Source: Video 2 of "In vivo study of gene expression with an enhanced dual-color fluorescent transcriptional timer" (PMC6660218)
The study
The authors build short-lived (destabilized) fluorescent transcriptional reporters, with translational enhancers to raise their brightness, and compare or combine them with long-lived reporters in living and fixed Drosophila tissues.

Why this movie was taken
To compare the two kinds of reporter live in one embryo, genotype w; STAT::edGFP/STAT::eRFP. Both are driven by the same STAT response element from the same genomic site and are nuclear-targeted. Green is destabilized sfGFP (matures in about 0.1 h, half-life about 2 h); red is stable TagRFP (matures in about 1.5 h, half-life about 20 h). One panel, both colours merged: a light-sheet maximum projection of the surface 25 µm only (slices 2 µm apart; 20X lens), at room temperature, stage 13 to stage 17, ending before somatic muscle contraction. Stacks were taken every 10 min; the printed clock runs 0 to 600 min. Scale bar 50 µm. The matching figure names tracheal pits and gonad; nothing is marked in the movie's first and last frames.

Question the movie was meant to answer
Where and when does each reporter's signal appear at the embryo surface, and how do the two compare over time?

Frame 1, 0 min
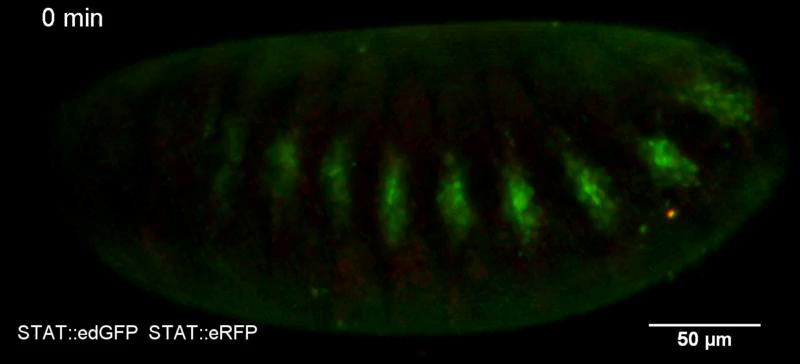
The Drosophila embryo carries repeated segmental groups of epithelial cells that use JAK/STAT signalling. In this pathway, secreted Upd ligands bind the receptor Domeless, the kinase Hopscotch is activated, and phosphorylated Stat92E enters the nucleus to switch on target genes. Other work shows that STAT acts in the tracheal placodes from stage 10, before they invaginate as tracheal pits (PMC2877871). Here the same STAT response element drives two nuclear reporters. Destabilized edGFP matures in minutes and decays within hours, so it tracks recent transcription; stable eRFP matures slowly and accumulates, so it keeps a record of past activity. The experiment asks how far apart the two readouts run in the same cells.

At the start, STAT-responsive cells already carry edGFP in about eight regularly spaced flank clusters, with another patch near one end, probably posterior. The segmental repeat fits tracheal pits, though nothing is marked. Grainy texture within clusters is consistent with nuclear reporter. Clusters toward the opposite end are dimmer, suggesting less recent output or less accessible tissue. The clusters show almost no eRFP of their own: their eRFP-channel signal is about a quarter of their edGFP signal, no higher a share than in the background haze. Very faint eRFP-channel bands already run dorsoventrally across the segments, either an older reporter record or autofluorescence. The diffuse edGFP-channel haze along the embryo's margins is probably autofluorescence rather than STAT activity.

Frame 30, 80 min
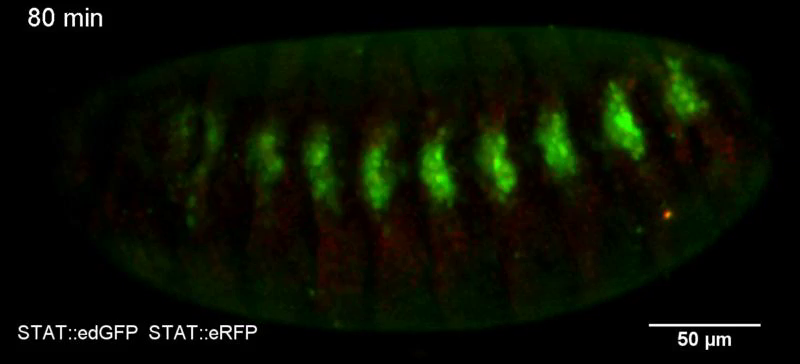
The STAT-responsive cells are making edGFP faster than they destroy it. With a half-life of about 2 h, edGFP can only climb like this if the STAT element has stayed active or its transcripts are still being translated. The flank clusters brighten steadily over the 80 min and resolve into distinct grains, probably nuclei, so cells may be packing closer or lying better within the imaged depth.

The posterior segments also come into register, mostly in the first 20 min. Their tilted clusters turn more upright and their spacing evens out, probably through late segment remodelling after germ-band retraction, though the whole mid-flank also slides dorsally then, so some rolling of the embryo adds to this. The terminal patch now reads as another member of the segmental series rather than a separate domain.

eRFP is already creeping up inside the clusters, although edGFP still masks it in the merged view. Its ratio to edGFP rises steadily, from about 0.25 to 0.32 on the display scale, as slowly maturing TagRFP should. The neighbouring epidermis now shows clear segmental eRFP bands with little edGFP, plain by 20 min and only slightly stronger afterwards. They could record STAT activity from before the recording. Thin eRFP-rich caps also show just dorsal to several clusters.

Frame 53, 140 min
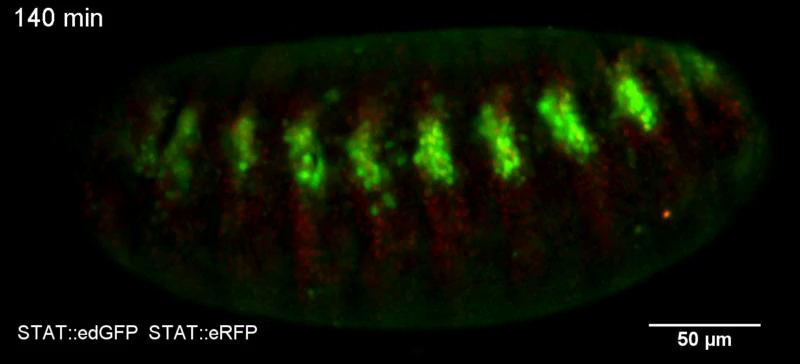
The STAT-responsive cells keep edGFP high while eRFP becomes plain in the same clusters, seen as mixed signal in nuclei of several mid-body and posterior groups by 120 to 140 min. This continues the gradual rise of the first 80 min, as TagRFP made over the preceding hours matures. Because edGFP has not collapsed, this looks like continued recent transcription plus an accumulating record, not a switch-off.

In the neighbouring epidermis, the eRFP bands narrow into sharper segmental stripes, running ventral to the clusters and as caps dorsal to them, with little edGFP. Their overall level hardly changes over this hour, while eRFP in the clusters grows by more than a third. A segmental pattern with its own time course favours a reporter signal over autofluorescence, and a steady level suggests STAT activity that had largely passed.

The clusters also loosen: small gaps open inside some, and separate edGFP-positive cells appear beside the mid-body groups, perhaps branching tracheal cells or deeper cells entering view. The last posterior cluster dims as it slips over the embryo's edge, so lost visibility is likelier than signalling shutdown.

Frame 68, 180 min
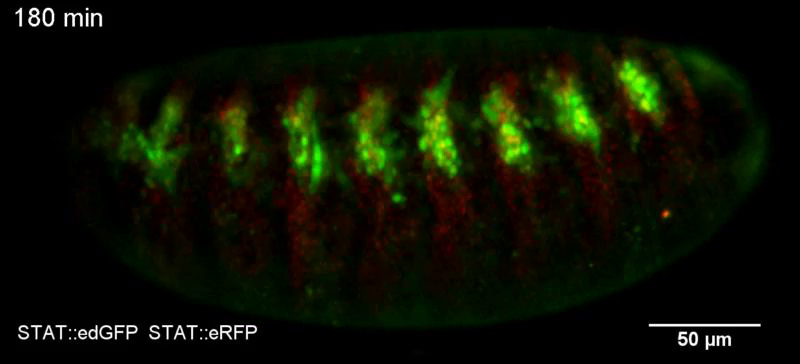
The STAT-responsive clusters are changing shape, from compact groups into drawn-out, branching ones. In a mid-body group, pointed edGFP-positive projections extend dorsally by 160 min and persist. A more anterior group, which had curled around a small gap, lengthens into a narrow strand, and the most anterior group sharpens into a forked shape by 180 min. Known tracheal development has cells migrating out and intercalating into branches at about this time, so branching is likely. Other elongating lateral cells, or deeper tissue entering the imaged layer, could look similar.

Within the clusters, eRFP catches up further: more nuclei carry both reporters, clearest in the mid-body and posterior groups. edGFP stays strong overall but eases in the second-to-last prominent posterior group after 160 min. That could mean local STAT output is starting to fall, though cell movement in depth could also contribute. The eRFP stripes in the neighbouring epidermis persist with little edGFP, as a stable record of earlier activity should.

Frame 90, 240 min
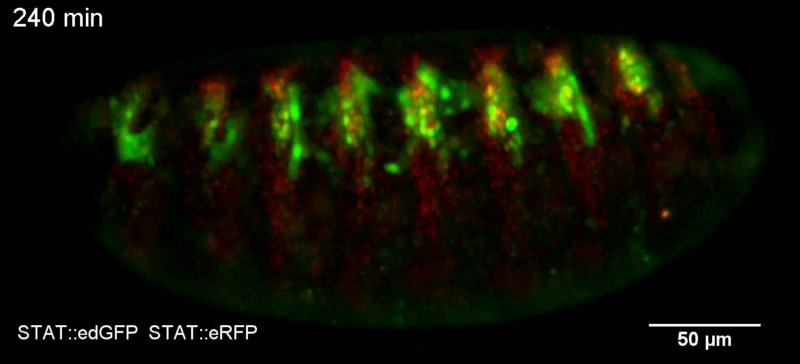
The STAT-responsive cells are diverging in their reporter balance. eRFP now clearly dominates the dorsal ends of several clusters and mixes with edGFP further ventrally. The dorsal ends never carried strong edGFP in this movie; they have been thin eRFP-rich caps since about 80 to 100 min, and they simply gain eRFP. So they probably continue the epidermal eRFP stripes, with low or earlier STAT output, rather than showing a fresh switch-off. Within the clusters themselves the ratio of eRFP to edGFP keeps rising, from about 0.48 to 0.56.

Other cells keep strong edGFP with little eRFP, suggesting recent or renewed transcription. In the third group, the bright strand resolves by 200 min into two bodies joined by a thin link, perhaps two elongated cells. The second-to-last prominent posterior group extends a ventral strand, and rounded edGFP-rich cells appear beside mid-body groups by 220 min. Tracheal branching could explain the strands, but the separate cells may belong to another lineage, such as haemocytes.

The clusters and epidermal stripes shift dorsally together, consistent with dorsal closure or embryo rolling. The mid-body dorsal point has gone by 200 min, so it was transient and is weak evidence for a lasting tracheal branch.

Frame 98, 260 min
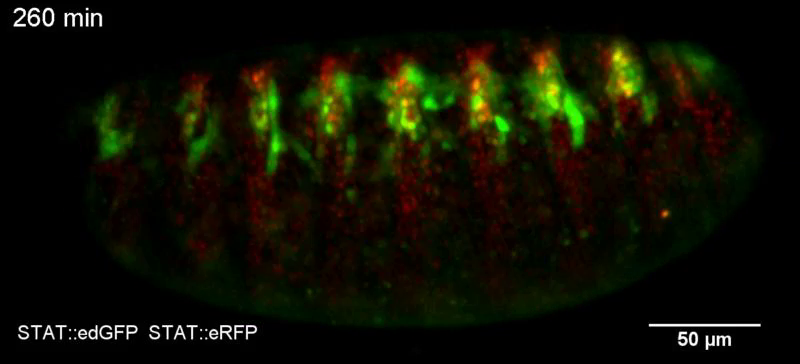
The STAT-responsive cells hold their edGFP while continuing to rearrange. The third group's two-bodied strand persists, and a dim oblique process from its ventral part now reaches further toward the fourth group. A slender edGFP-positive strand also stands out ventral to the fourth group, and the ventral strand of the seventh brightens and thickens. These shapes suit elongating tracheal cells, but other elongated lateral cells remain possible. The brightening could mean new STAT output or a cell moving into the imaged depth.

Some separate cells change faster. The oval edGFP-rich cell ventral to the mid-body groups is gone from its place, while the rounded cell beside the sixth group becomes more elongated. Loss in 20 min is too quick for edGFP decay alone, so movement is likelier, as in a migratory cell.

eRFP still marks the dorsal ends, and more eRFP grains appear near the posterior end. The clusters shift anteriorly, most at the front, so tissue movement or embryo rolling may explain both this gain and the shrinking of the first group.

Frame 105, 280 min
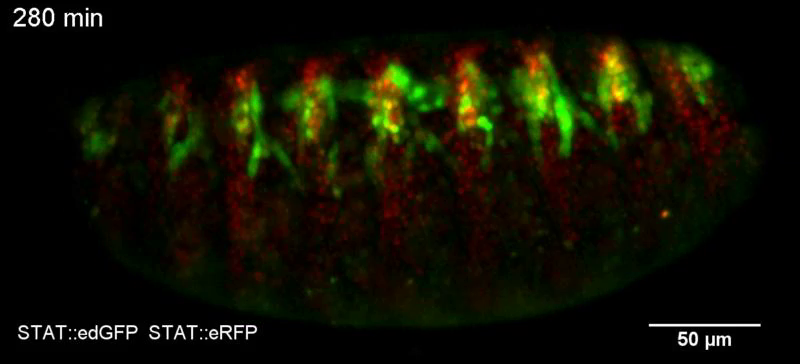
The edGFP-positive cells are forming longer, better-connected arrays, as expected if tracheal branches are extending and meeting. A dim bridge between the fourth and fifth groups strengthens and now nearly spans the gap, perhaps as dorsal trunk. The third group's oblique process, pointing ventrally and posteriorly, sharpens into a clear fork, and a similarly angled process appears beside the seventh. This repeat across segments favours branching over scattered migratory cells, though deeper tissue entering the imaged layer could also reveal them. Because the reporters are nuclear-targeted, such smooth strands probably reflect elongated nuclei, blurred nuclear rows or some cytoplasmic edGFP.

Behind the fifth group, the edGFP-rich body gives way to a short chain of rounded cells meeting its dorsal side, so these may have moved or newly come into view. At the posterior end, edGFP resolves into a rounded patch, possibly developing spiracle, where JAK/STAT activity is known. The first group dims while the tissue shifts anteriorly, so lost visibility remains likely. eRFP keeps its dorsal and striped pattern.

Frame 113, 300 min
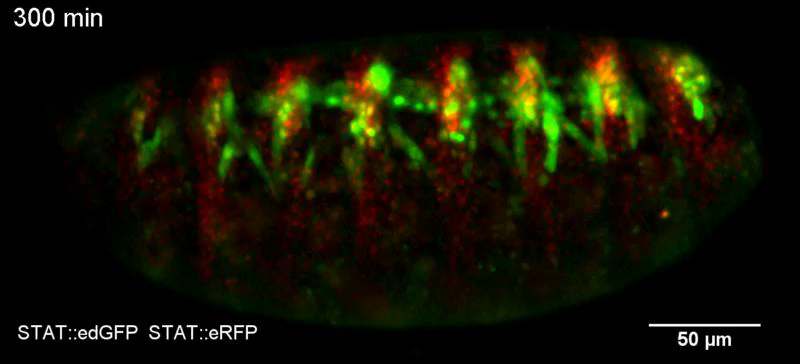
The edGFP-positive cells now resolve into two repeated arrangements. Along a dorsolateral line, rounded cells bead the gaps from the fourth group almost to the seventh, with a bright one lying in the earlier dim bridge. They could be part of the dorsal trunk or cells travelling along it, such as haemocytes, and the rise at this spot may be a cell's arrival rather than new transcription.

Ventrally, the third group's fork thins at its junction into separate, tapered rods. Matching oblique rods sharpen behind the fifth and seventh groups, with a fainter one behind the sixth. I earlier favoured tracheal branching here, but smooth, discrete spindles repeated by segment fit elongating muscle fibres at least as well; neither identity is marked.

eRFP strengthens dorsally in the eighth group and mixes with edGFP in the terminal patch, consistent with continued maturation. The first group is lost as anterior tissue shifts forward, so its disappearance need not mean STAT shutdown.

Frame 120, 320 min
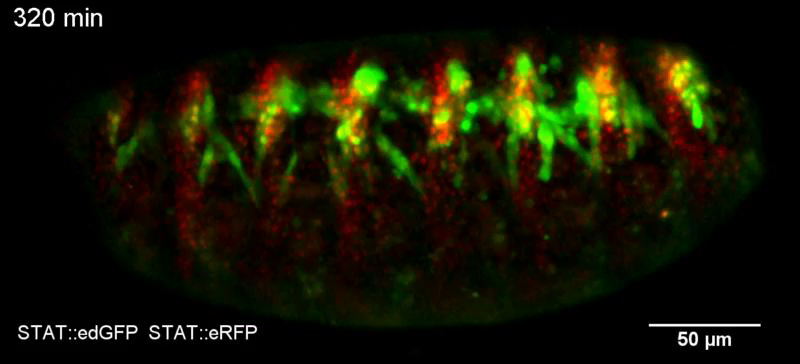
The edGFP-positive cells now separate into steady rods, restless rounded cells and a dimmer continuous cord. The rods keep their oblique layout while the tissue shifts anteriorly: the one behind the third group becomes slimmer and more continuous, with its tip nearing the base of the fourth, and the one behind the fifth sharpens. Stable, tapering fibres repeated by segment further favour elongating muscle, though fine tracheal branches are not excluded.

The rounded cells rearrange within 20 min. The bright bead between the fourth and fifth groups is gone from there and one now sits against the fourth, perhaps the same cell. The chain behind the fifth breaks up, and edGFP-rich cells gather behind the sixth and between the seventh and eighth. These changes suit migratory cells such as haemocytes. Beneath them, a grainy band still links the fourth and fifth groups and continues posteriorly. It stays while the beads move, so it remains a good candidate for the dorsal trunk, which forms where branches of neighbouring segments fuse (PMC2877871).

The posterior flank also slides ventrally by about 4–5 µm by the printed bar, so more dorsal tissue is starting to enter view. That bar makes this embryo only about 325 µm long, against 400–600 µm for eggs of this species group (PMC9992389), so true distances are probably larger. eRFP keeps its dorsal and striped pattern and mixes further with edGFP in the terminal patch, as continued maturation predicts.

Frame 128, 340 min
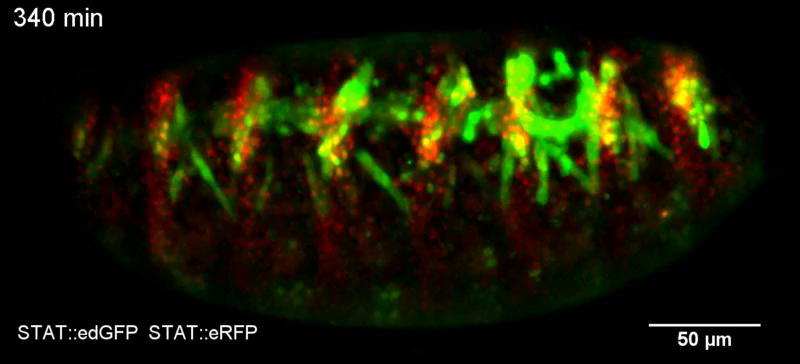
The edGFP-positive cells between the seventh and eighth groups now show as a thick arc around an unlabelled, rounded space about 18 µm wide by the printed bar, open dorsally except for a few small cells. The whole flank has slid ventrally by about 7–10 µm in the same 20 min, carrying dorsal tissue into view. Much of the arc has therefore probably rolled into the imaged layer rather than assembled or switched on here, although cells were already gathering at this spot. It could be the gonad, with STAT-active somatic cells around unlabelled germ cells; in other embryos these cells align at stage 13 and compact into a sphere by stages 14 to 16 (PMC3530444). A gut loop or another organ is also possible, and the identity is unmarked. My haemocyte reading now looks less secure for these gathered cells. The arc has little eRFP, as recent transcription predicts.

The fifth group's dorsal body changes from round to pointed, extending dorsally. The rod behind it becomes straighter and smoother, still fitting a maturing muscle fibre. The grainy band between groups four and five persists, as dorsal trunk would.

Anterior groups also move forward by about 14 µm while posterior ones barely move along this axis. This gradient favours tissue stretching, perhaps with head involution, over simple drift of the embryo. eRFP stripes move with the tissue and persist.

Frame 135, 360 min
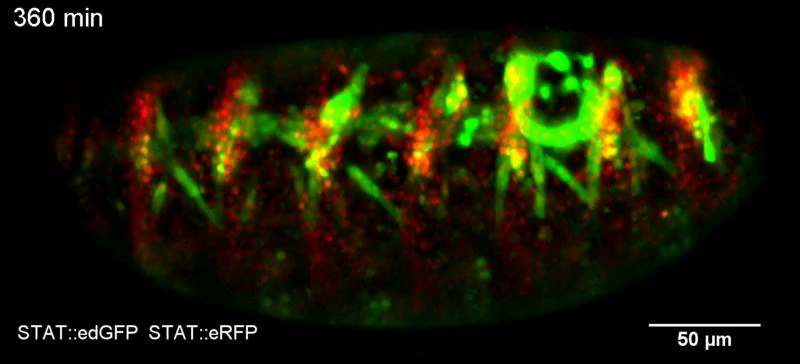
The edGFP-positive cells behind the seventh group now appear as a smoother, nearly complete ring around the unlabelled space, with several small, rounded edGFP-positive cells within it and at its dorsal rim. The flank slides ventrally by a further 5–6 µm in these 20 min, so part of this closure is probably the dorsal side of the ring coming into view; the rest may be cell rearrangement. If this is the gonad, the inner cells could be somatic cells, which are known to wrap and interleave with germ cells, or germ cells responding to Upd. A visceral ring seen end-on is not excluded.

Ventral to the ring, the tangled strands resolve into separate straight rods, strengthening the muscle-fibre reading. In the terminal patch, scattered edGFP cells join into an elongated strand reaching ventrally, perhaps spiracle or muscle, while eRFP stays dorsal.

Anterior groups again move forward, by about 8–9 µm at the front, while the eighth hardly shifts along this axis, so the tissue is still stretching. In several groups, including the third and sixth, eRFP now outweighs edGFP on the display scale, so the record is overtaking the recent readout.

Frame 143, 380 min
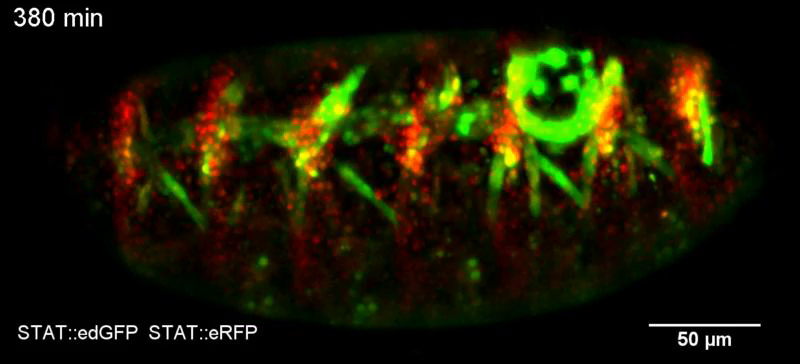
The edGFP-positive cells around the former open space keep their ring while the cells inside join up. Separate rounded cells at 360 min now form a cap under the dorsal rim, shrinking the unlabelled interior. This fits continued gonad compaction, with somatic cells probably interleaving with germ cells, although an internal organ seen end-on remains possible.

Elsewhere, some cells appear to be losing recent STAT output. The small spindles flanking the third group dim in edGFP and look more mixed with eRFP, and the oblique rod behind it loses its faint dorsal extension. If edGFP synthesis stopped, its 2 h half-life would remove only about 11% in 20 min, so movement out of the imaged layer probably adds to the fading. The fifth group's dorsal body slims into a longer spindle, and the eighth's dorsal end also becomes pointed, as in elongating cells.

Anterior groups advance about 6–8 µm while the terminal patch barely moves, so stretching continues. eRFP stays in the same groups and stripes.

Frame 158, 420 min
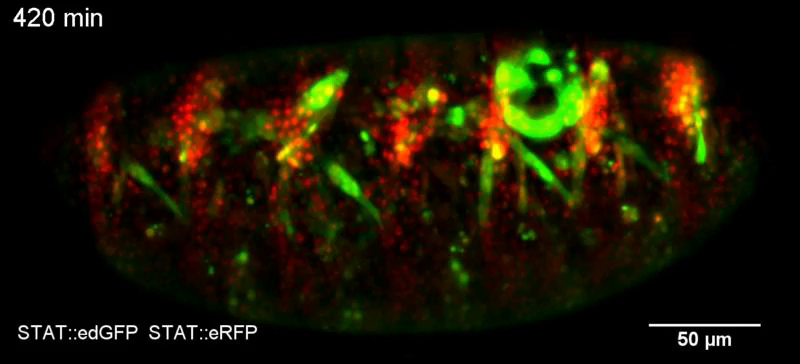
The STAT-responsive epidermal groups are moving from recent transcription toward stored history. The third, fourth and sixth groups lose much of their mixed signal and become strongly eRFP-dominated, resolving into distinct nuclei; the eighth follows less far. With its 2 h half-life, edGFP could fall about 21% in 40 min if synthesis stopped, while late-maturing TagRFP adds to the contrast. Depth changes may contribute.

The cells around the putative gonad still look bright, but their edGFP is no longer climbing: the ring's summed signal is about a quarter lower than at 360 min, close to the 29% that decay alone could remove in that hour. The brightest parts are saturated and the tissue moves, so the frames cannot tell slow shutdown from continued output. The cap, still joined at 400 min, breaks into separate rounded cells by 420, and the ring barely narrows. My earlier account of steady compaction was therefore too simple; somatic cells may still be rearranging.

The fifth group's dorsal spindle sends out a thin dorsal tail at 400 min, then becomes shorter and thicker. The rod behind that group swells near its dorsal end, perhaps where a muscle fibre's nuclei gather. Ventrally, new speckled clusters carrying both reporters could be haemocytes with engulfed material.

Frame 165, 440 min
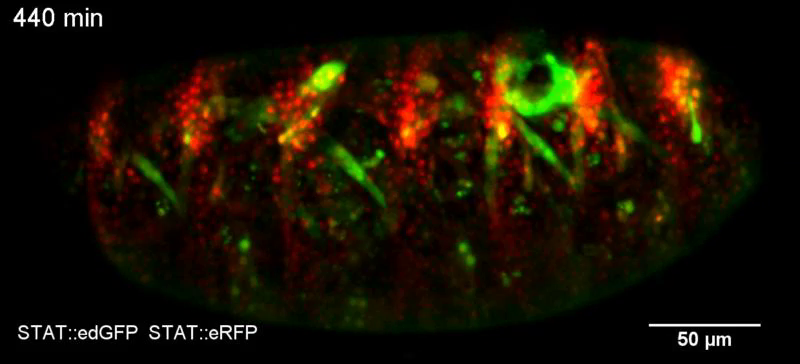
The cells around the putative gonad change faster than STAT output can account for. The ring's anterior limb fades sharply, the separate rounded cells in its dorsal opening disappear, and a short projection remains at its dorsoposterior end. If synthesis stopped, edGFP would lose only about 11% in 20 min, so these cells have probably moved together or out of the imaged layer. The ring, neighbouring eRFP-rich groups and rods shift dorsally together by about 6–8 µm, less at the anterior end, so rolling or twisting of the embryo could hide part of the ring. The smaller outline is therefore weak evidence for compaction. The ring's still-bright arc suggests recent STAT output persists there.

The oblique rods keep their positions relative to the groups. The one behind the fifth loses its dorsal swelling and becomes more even, as an elongating muscle fibre might. The bright cell between the sixth and seventh groups fades, while speckled clusters appear just ventral to it, possibly mobile haemocytes. eRFP remains strong in the epidermal groups, preserving their history.

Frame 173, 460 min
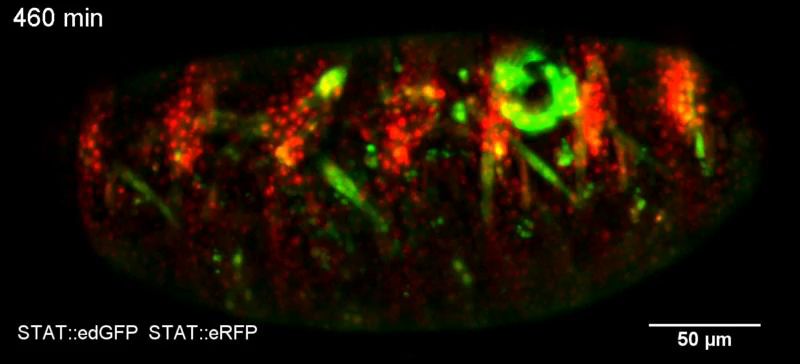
The cells around the putative gonad come back into view still rich in edGFP. Their ring regains its bright anterior limb, and rounded edGFP-rich cells again fill much of its dorsal opening. The ring, neighbouring epidermal groups and rods move back ventrally together by about 7–8 µm, reversing the last shift. Embryo rolling or twisting therefore probably hid those cells at 440 min, although some rearrangement within the ring is still possible. With the tissue back in place, the ring's edGFP is only about 12% below its 420 min level, less than the 21% that decay alone would remove, so some STAT output probably continues, although saturated parts may hide part of the loss.

Other edGFP signals weaken despite this return. The rod behind the third group becomes faint, the fifth group's dorsal spindle shrinks and loses its ventral trail, and the terminal strand shortens and dims. Falling STAT output may contribute, but decay alone would remove only about 11%. eRFP-rich nuclei remain prominent in the groups, preserving their history.

Rounded edGFP-positive cells newly stand out between the sixth and seventh groups, while the side cell on the fifth group's rod is lost. These quick changes suit mobile cells such as haemocytes, though altered depth could also reveal or hide them.

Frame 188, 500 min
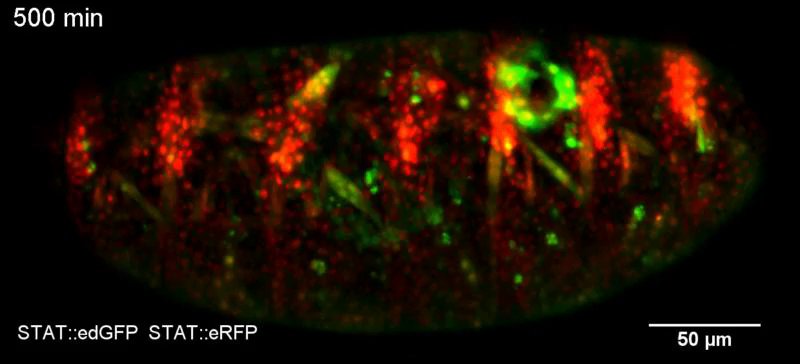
The rod-shaped cells, probably muscle fibres, are now following the epidermis from recent STAT transcription toward stored history. The oblique rod behind the seventh group, the straighter ones ventral to it and the fifth group's dorsal spindle all keep their places but lose edGFP relative to eRFP. Reduced synthesis, with a maximum decay of about 21% in 40 min, plus late-maturing TagRFP could produce this gradual shift. The spindle also changes from rounded to tapered, as an elongating cell would.

The ring around the putative gonad still has the brightest edGFP on the flank, so STAT output there probably fell later than in the rods. It holds until 480 min, then loses about a third of its bright signal in 20 min, when brighter spots, perhaps nuclei, and mixed-signal cells stand out along its anteroventral side. Decay alone could remove only about 11%, so a small change of depth or rearrangement must add to any easing of output.

Speckled edGFP clusters multiply and change position across the ventrolateral flank, favouring mobile cells such as haemocytes, possibly carrying engulfed material. The two most anterior visible groups advance about 3–5 µm while mid-body groups shift slightly backward, so stretching continues.

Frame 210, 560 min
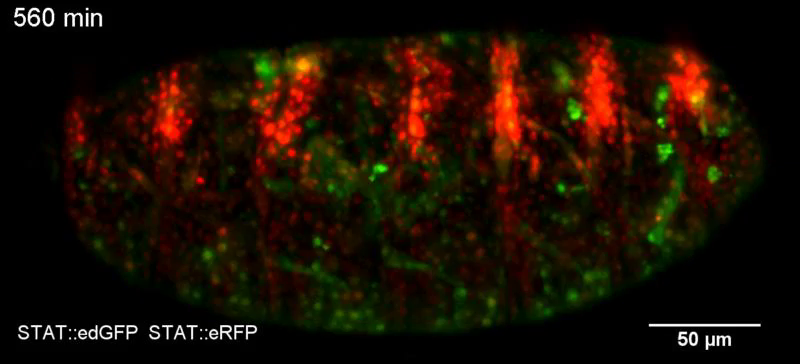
The STAT-responsive cells change at two speeds. Until 540 min, the ring around the putative gonad loses edGFP mainly from its anteroventral side, where mixed signal remains, while its posterior limb stays bright. Lower STAT output is possible there, but so is slow sinking or rotation.

By 560 min the ring is almost gone, leaving a faint patch. Decay could remove only about 11% in 20 min, so the cells probably left the imaged layer. The eighth group and the rod behind the seventh jump dorsally by about 11–13 µm, while edGFP grains and strands emerge ventrally, as embryo rolling would produce. That rod's abrupt fading therefore says little about its transcription.

Speckled edGFP-rich clusters gather between the eighth and terminal groups from 520 min, fitting mobile haemocytes. A new edGFP-positive body brightens dorsally beside the fifth group by 540 min, through new output or arrival. The epidermal groups, with little edGFP, keep strong eRFP as a record of past STAT activity.

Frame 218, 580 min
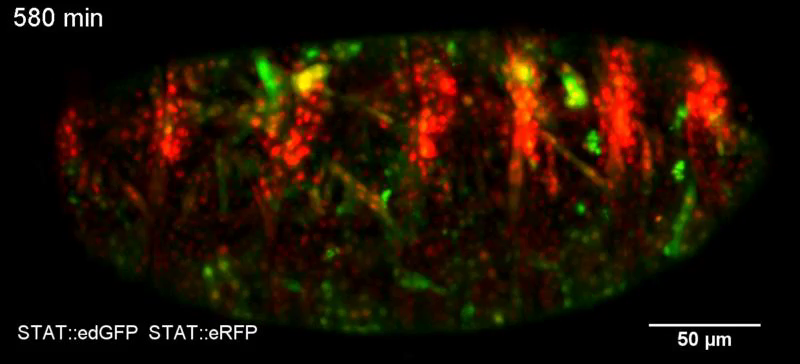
The embryo's tissues have slid ventrally again, by about 8–10 µm, showing that the sudden edGFP losses at 560 min were largely not transcriptional. A bright edGFP body, with some mixed signal, stands between the seventh and eighth groups where only a faint patch remained. It has the shape and place of the ring's posterior limb as last seen at 540 min, and a mixed-signal body also returns at the dorsal end of the seventh group, where the anterior limb lay. So this is probably part of the same ring re-entering the imaged layer, not a newly compacted organ. Its higher share of eRFP fits an ageing record. The anteroventral arc, already weak at 540 min, does not return.

The probable muscle fibres behind the fifth and seventh groups also return as sharp rods carrying both reporters. The latter straightens from a curve, perhaps from tension or a changed angle. Posterior groups move about 6–8 µm posteriorly while anterior ones barely move, so the embryo is probably stretching or twisting.

The speckled clusters shift ventrally mostly as a set with the surrounding tissue, so this interval offers little support for independent haemocyte migration. eRFP remains strong in the epidermal groups, preserving their history.

